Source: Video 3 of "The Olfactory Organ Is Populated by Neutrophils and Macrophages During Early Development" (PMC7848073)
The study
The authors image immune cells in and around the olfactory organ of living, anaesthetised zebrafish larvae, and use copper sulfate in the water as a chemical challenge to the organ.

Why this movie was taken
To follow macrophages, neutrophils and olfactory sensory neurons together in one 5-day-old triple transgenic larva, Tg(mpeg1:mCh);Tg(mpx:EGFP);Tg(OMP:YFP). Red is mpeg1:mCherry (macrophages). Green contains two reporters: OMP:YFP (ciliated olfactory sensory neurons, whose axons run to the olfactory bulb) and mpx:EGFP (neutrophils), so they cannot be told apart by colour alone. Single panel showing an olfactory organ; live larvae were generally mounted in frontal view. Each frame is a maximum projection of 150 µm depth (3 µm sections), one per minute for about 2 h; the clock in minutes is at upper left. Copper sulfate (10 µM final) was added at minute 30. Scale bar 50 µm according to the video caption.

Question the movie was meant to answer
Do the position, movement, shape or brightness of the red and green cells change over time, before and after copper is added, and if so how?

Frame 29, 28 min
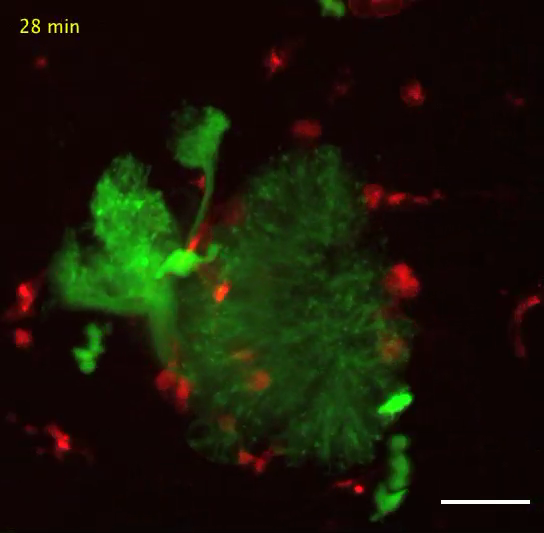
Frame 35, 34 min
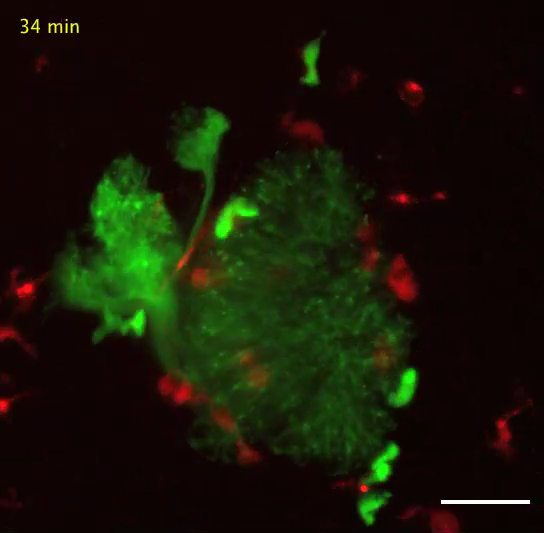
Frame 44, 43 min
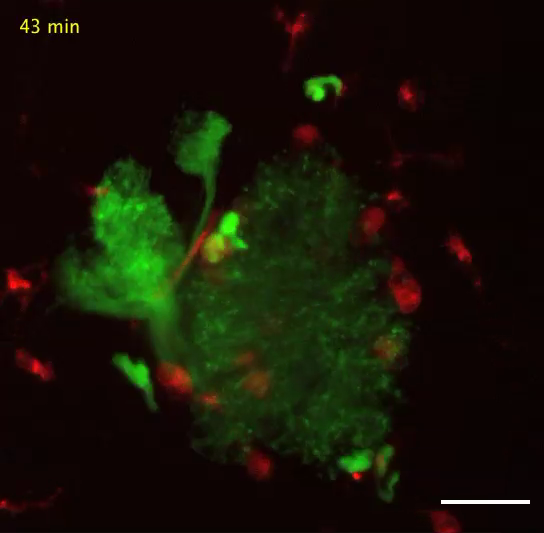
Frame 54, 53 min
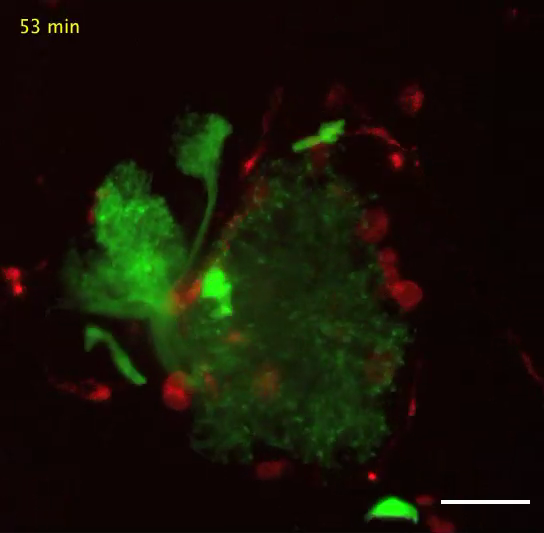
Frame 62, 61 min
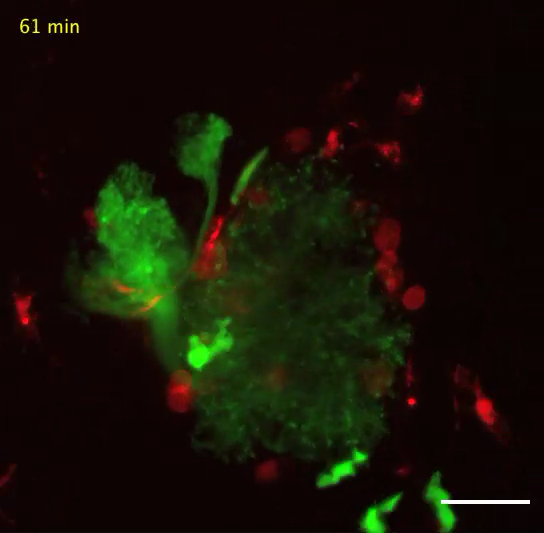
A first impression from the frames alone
Rim macrophages become large, smooth, disc-like cells that stay on the border while distant macrophages remain smaller or branched. Seen: the rim cells are a mixture of branched and compact shapes early on. From about 40 min they become broad, smooth discs, forming a lateral row of about three by 53-83 min and a dorsal pair by about 95-119 min. They hold these positions while neutrophils pass. Several outer macrophages stay small or keep processes. Inference: a local signal from copper-exposed epithelium may drive a stationary, probably phagocytic or stressed state instead of migration into the tissue. Some cells near the nerve root and on the lateral rim are already compact by 28 min, so mounting, illumination or an earlier disturbance could have started it. Bleaching of thin processes could exaggerate it.

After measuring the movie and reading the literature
Macrophages look swollen around copper-treated smell organ
Around one larval zebrafish smell organ, large rounded macrophages become much commoner at the border than farther away, as the source paper already says, but in this movie the change begins before the stated copper addition, and following cells one by one did not prove that most of them swell.

The decisive controls are missing: no untreated macrophage movie, no 3D stack and no phagosome or death reporter. A single-cell test could be run, and it was equivocal. Of 35 rim tracks, 15 grew by at least a quarter and 10 shrank by at least a fifth; far tracks split 5 and 5 of 15. Tracks are short and links may swap touching cells, so this neither proves nor excludes swelling of most cells.

The population change is clear in this larva. Large compact objects made up 4 of 149 rim object-frames in the first 15 minutes and 216 of 716 in the last hour; outside the organ they were 0 of 215 and 5 of 505. These counts repeat the same few cells. Some tracks do show growth almost in place: the nerve-root cell went from 247 to 666 px with a net shift of 9 px. Simulated dimming does not make such cells; strong blur reproduces the median width but under half the large objects.

The first reading needs narrowing. Only some cells are smooth: a lateral cell is vacuolated, and the nerve-root disc begins as two touching bodies. Only 11 of 18 large rim tracks stayed within 15 px, 7 of 15 far tracks did too, and rim steps did not shorten after copper. The best single step in size is at 23-24 min, before copper at 30 and before the proposed 40. The organ's green signal is also falling by then.

In Video 2, copper came at 14 min. The right organ's rim cells grew from radius 7.8 to 10.9 px and partly receded; the left organ changed little (6.3 to 6.9). Outer cells rose slightly, and some became round. The repeat is therefore one clear organ of two.

The best reading is debris uptake beside dying epithelium. The paper's TUNEL figure shows death in copper-treated organs, and vacuolated macrophages after uptake are known in zebrafish (PMC4819607). That mechanism is inferred. Green inside discs exceeded surroundings by only five levels, and the paper's own panel shows overlap before copper. Recruitment of already large cells, preparation damage and a mistimed addition remain open.

The paper already reports this: perimeter macrophages 'swell over time' in Figure 7, fixed cells are swollen in the video caption, and Figure 10 draws rounding. It describes rounding in non-local cells too, so a strictly local effect is not its claim. What remains from this check is measurement in one movie and a caution that the change starts before the stated copper time.

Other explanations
(a) Mounting or light damage started it. For: step at 23-24 min; organ green, 65 at 15-17 min, is already 55 at 29-31. Against: right organ of Video 2 enlarges mainly after copper. 25% as main cause here.
(b) Copper was present earlier than labelled. For: green fall and size step begin together. Against: text, caption and Fig 7A' all say 30 min. 15%.
(c) Recruitment or turnover, with large cells arriving rather than local cells growing. For: tracks split 15 up, 10 down of 35; the authors count more macrophages in the organ after copper (Fig 6C, F). Against: clear in-place growth in examples; rim objects per frame only rose from about 10 to 11-14. 25% as a major contributor.
(d) Depth blur or z-drift. For: sigma 4 px reproduces the median width. Against: makes under half the large objects. 15% as main cause.
(e) Touching cells merged in projection. For: the nerve-root disc begins as two bodies. 15% as a contributor to the counts.
(f) Bleaching of thin processes. Against: simulated dimming fails. <5%.
(g) Direct copper stress or death. No reporter; rim bias argues against. 10%. Shares overlap.

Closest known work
Nearest: PMC7848073 (source, opened): same movie, cells, perimeter, swelling, fixed behaviour and phagocytic reading. Left over here: counts, and the pre-copper onset as a caveat; no new phenomenon.
PMC4819607 (opened by passages): wild-type zebrafish macrophages become vacuolated on taking up debris, slow transiently and revert within 4 h; snapc1b mutants have enlarged discoid immotile macrophages. Same shape-uptake link; differs in tissue and cause, and slowing was not found here.
PMC4553390 (opened by passages): spinal microglia become spherical within minutes on engulfing ablated neurons, but area falls (229 to 129 square micrometres).
PMC4521581 (opened by passages): tnfa+ wound macrophages flattened, lobulated or round, tnfa- dendritic; different injury.
PMC7820375 (opened by passages): macrophages and hair-cell injury; the search returned no shape-change passage.

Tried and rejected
Per-frame organ mask shrank as green faded (85,392 to 46,052 px) and falsely placed discs outside; replaced by fixed drift-corrected mask. Bleaching rejected by simulated dimming; blur only partly rejected. Green cargo inconclusive. Post-copper slowing not found (one-minute centroid jitter limits the test). The claim that rim cells individually swell was tested and is equivocal (15 up, 10 down of 35). The claim that Video 2 repeats was narrowed to one of two organs. Micrometre sizes withheld: the Fig 7 bar (75 µm) and the video caption (50 µm) were not reconciled.

